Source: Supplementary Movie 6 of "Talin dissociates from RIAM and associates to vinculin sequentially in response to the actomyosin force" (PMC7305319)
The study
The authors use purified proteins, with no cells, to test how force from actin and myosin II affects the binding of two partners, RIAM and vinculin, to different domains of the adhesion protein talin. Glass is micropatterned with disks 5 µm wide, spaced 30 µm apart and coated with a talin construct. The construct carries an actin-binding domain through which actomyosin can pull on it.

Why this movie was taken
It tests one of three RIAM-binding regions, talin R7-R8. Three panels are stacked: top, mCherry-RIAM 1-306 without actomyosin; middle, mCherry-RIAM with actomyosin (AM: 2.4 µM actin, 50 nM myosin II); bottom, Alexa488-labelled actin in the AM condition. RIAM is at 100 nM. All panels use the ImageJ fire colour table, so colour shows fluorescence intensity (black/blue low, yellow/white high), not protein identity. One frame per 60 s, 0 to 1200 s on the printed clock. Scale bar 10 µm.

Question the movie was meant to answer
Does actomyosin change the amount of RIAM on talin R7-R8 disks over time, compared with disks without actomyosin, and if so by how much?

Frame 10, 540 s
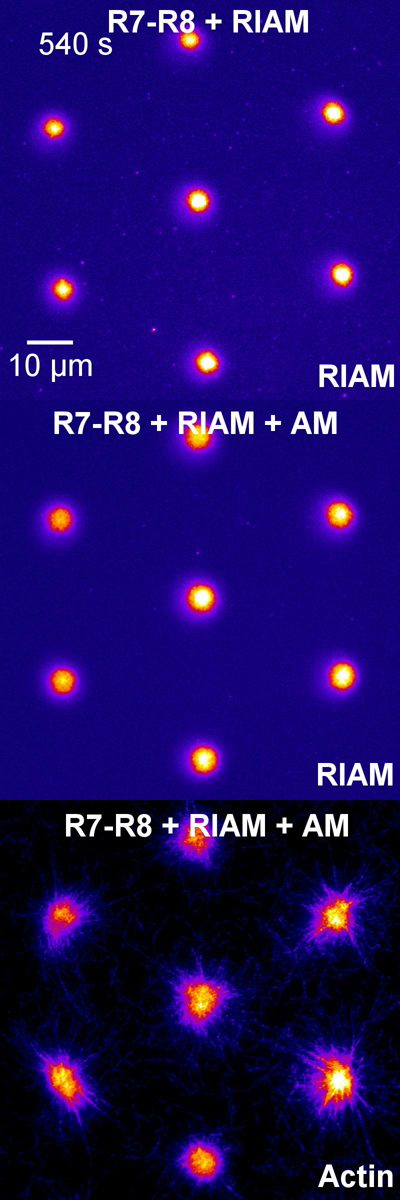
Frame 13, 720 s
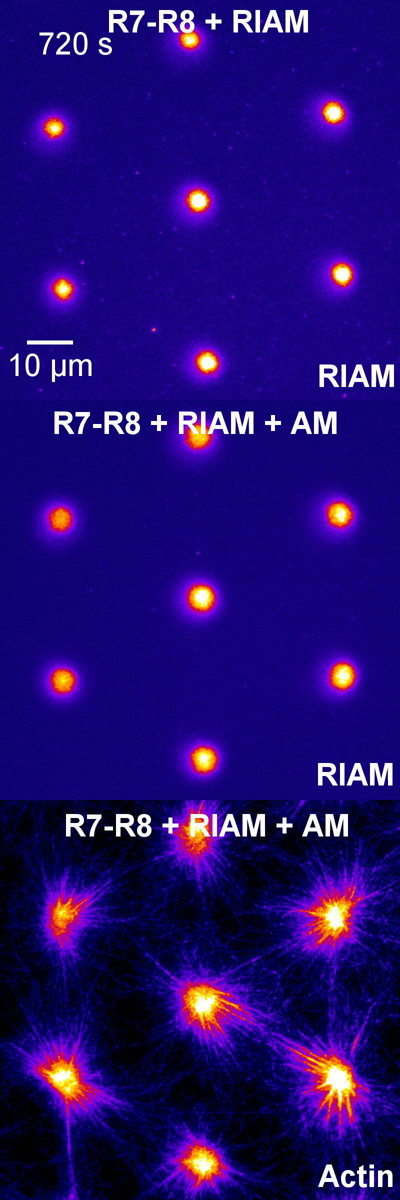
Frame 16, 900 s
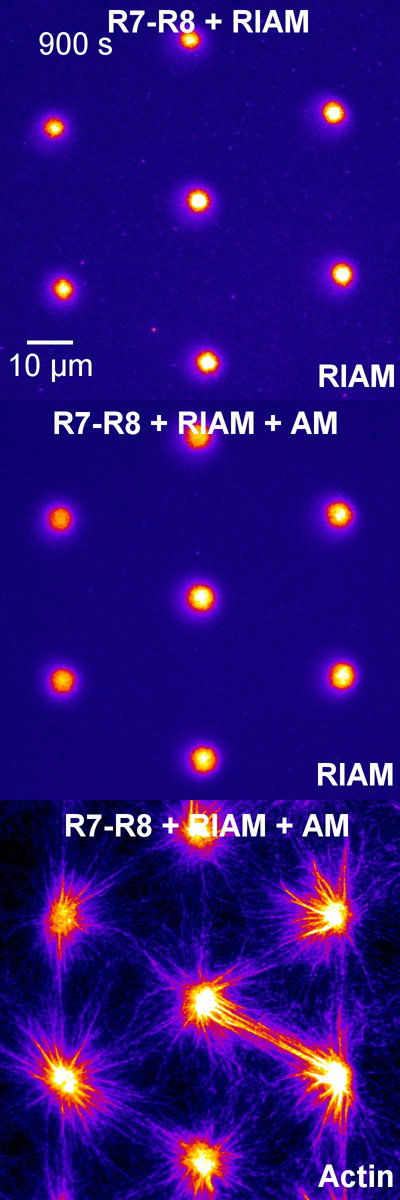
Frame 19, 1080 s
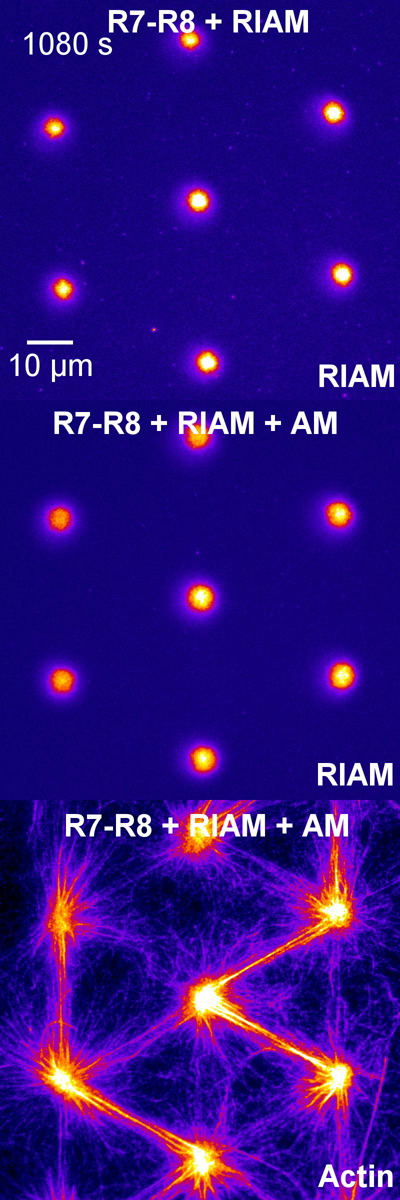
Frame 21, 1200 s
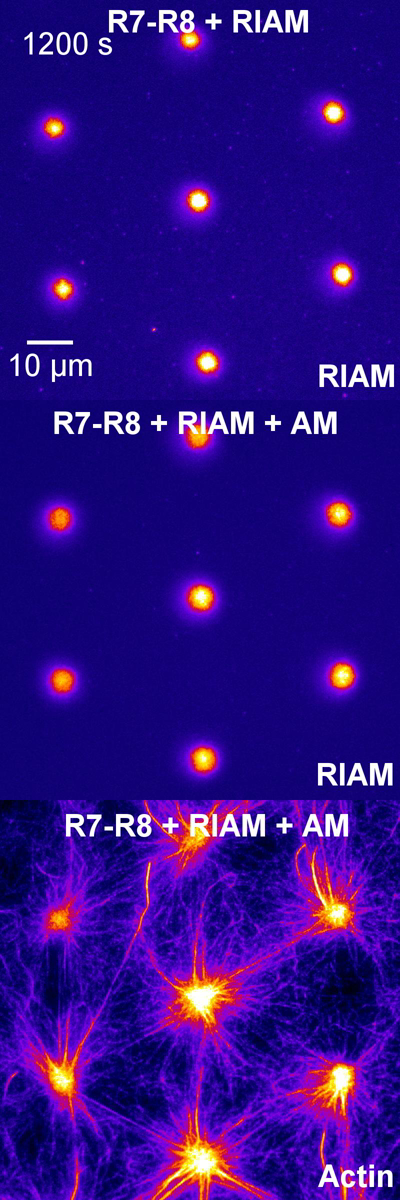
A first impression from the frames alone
Cables of different ages fail almost together across the field. Frames: the central to lower-right cable is continuous from frame 14, the central to upper-right one is thick only from about frame 18, and the left and bottom ones also become strong late. All are gone or reduced to faint strands by frame 21. Failure therefore does not follow the age of a single cable. Inference: in a connected tensile network, one break could shift load onto the others and start a cascade. Alternatively, a field-wide change such as myosin or ATP state, light-induced filament severing or bundles lifting out of focus could act on all of them. The background predicts pulling, not a near-synchronous collapse.

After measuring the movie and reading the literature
Actin cables break together once, cause unknown
Four of four measurable actin cables linking protein-coated disks were lost in the last minute of this movie, one other having failed a minute earlier, but cables in the paper's other movies also break and mostly re-form, so this may be ordinary turnover and a chain collapse is untested.

The test that would settle the cause is missing: one frame per minute hides the order of breaks, and no cable was cut and no light or ATP level varied. Mechanism is therefore untested.

Talin disks gather actin and myosin, and cables grow between neighbours. Between frames 20 and 21, 4 of 4 cables above threshold broke. A fifth, lower-left to bottom, had fallen from 106 to 28 a minute before. Old and young cables went alike. Nine of 12 disk pairs lost signal and three gained. Two cables below the bottom disk grew meanwhile (20 to 105 and 17 to 67), so "all across the field" is too wide. Steady RIAM sharpness and background texture, and an 8% fall in total actin, argue against focus or bleaching, though no z-stack rules out one cable lifting.

Five other movies show what happens if recording continues. Of 113 breaks at the base setting, 82 were followed by a new cable between the same two disks (visible). This includes R7-R8 disks in Movie 3, 8 of 12, though with vinculin head in place of RIAM. Movie 6 stops before re-forming could be seen: 0 of 5.

Bursts are the open point. When at least four cables were on, four or more broke in 1 of 3 minutes in Movie 6 and 3 of 6 in Movie 8, but in 0 of 44 in Movies 1, 2 and 3. Movie 5 could not be tested. All on cables were lost in 0 of 50 such minutes outside Movie 6. Independent loss of four cables would have probability 0.0005 at Movie 3's rate, 0.012 at Movie 6's own, and 0.22 at Movie 5's. The permutation test gives p=0.012, but 0.00-1.00 across thresholds, and the interval was picked by eye. These numbers count against pure independence, without showing a cascade.

I favour turnover of cables that matured together (about 65%), over coupled failure (about 22%) or a field-wide chemical or light change (about 8%); the buffer regenerates ATP and contains antioxidants.

The paper says that actomyosin "self-organizes transiently". Its stills show rearranging cables, but Figs 2, 3 and 4 do not plot their failure. Fracture of contractile rings is known (PMC9618044). What remains is one burst in one field and a count of re-forming cables. RIAM shows no step, so the paper's conclusion on R7-R8 is untouched.

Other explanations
1. Correlated failure through the connected network (load transfer or cascade). About 22%. For: 4 of 4 in one minute, 9 of 12 pairs falling, bursts in 3 of 6 minutes in Movie 8. Against: 0 of 44 such minutes in Movies 1-3; disks are fixed to glass, which should limit load sharing (inference). The needed tests, second-scale imaging and cutting one cable, cannot be run here.
2. Field-wide chemical or light change. About 8%. For: broad, nearly simultaneous fall. Against: ATP-regenerating mix, DABCO and DTT; two cables grew in the same minutes; other movies rebuild cables under repeated imaging. Light dose and ATP were not varied.
3. Cables leaving the focal plane. About 4%. Against: steady RIAM focus and background texture; methylcellulose is present. No z-stack exists, and a static RIAM disk does not prove where a cable is, so this is not excluded for single cables.
4. Bleaching, display or splicing. About 1%. Against: local changes of both signs, no repeated frame.

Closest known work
Nearest opened: PMC7305319 (source). Same assay, says self-organisation is transient. Left as new: only the per-cable break and re-form count, and one burst in one field.
PMC9618044 (opened): contractile rings without turnover aggregate myosin, lose tension and fracture. Same kind of instability; differs in being rings over tens of minutes, with no anchored cable array.
PMC3545444 (opened): myosin filaments buckle and break single membrane-bound actin filaments. Differs: fragmentation only at about 0.3-1 µM ATP, not at 10 µM or above, which counts against direct filament severing in this 2 mM ATP assay.
PMC12757075 (passages read): same lab's patterned actomyosin method with alpha-catenin; no cable collapse in those passages.
PMC7846802 (not opened; abstract): stress in tethered bundles nicks filaments, then repair. A lead only.
PMC3388086 (not opened; abstract): contraction of crosslinked active gels.
Sonam et al. 2021 (forces of actomyosin fibres on alpha-catenin) was seen only as a reference and not read.

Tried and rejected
Focus step, bleaching and splice: no sign. Effect on RIAM: no step after the breaks (central disk 156, 157, 156). Claim that clustering is proven: rejected, p depends on threshold (12 settings). My earlier claim that the loss was well within ordinary rates: weakened, because independent loss at the same-construct rate gives 0.0005. Claim that only local cables fell: rejected, 9 of 12 pairs fell. Limits: automatic disk centres in other movies, straight-line edges, so a cable that bends or moves aside counts as a break, and a flicker at threshold can count as re-forming; edges in one field are not independent. Search for cascades or avalanches gave no direct match.

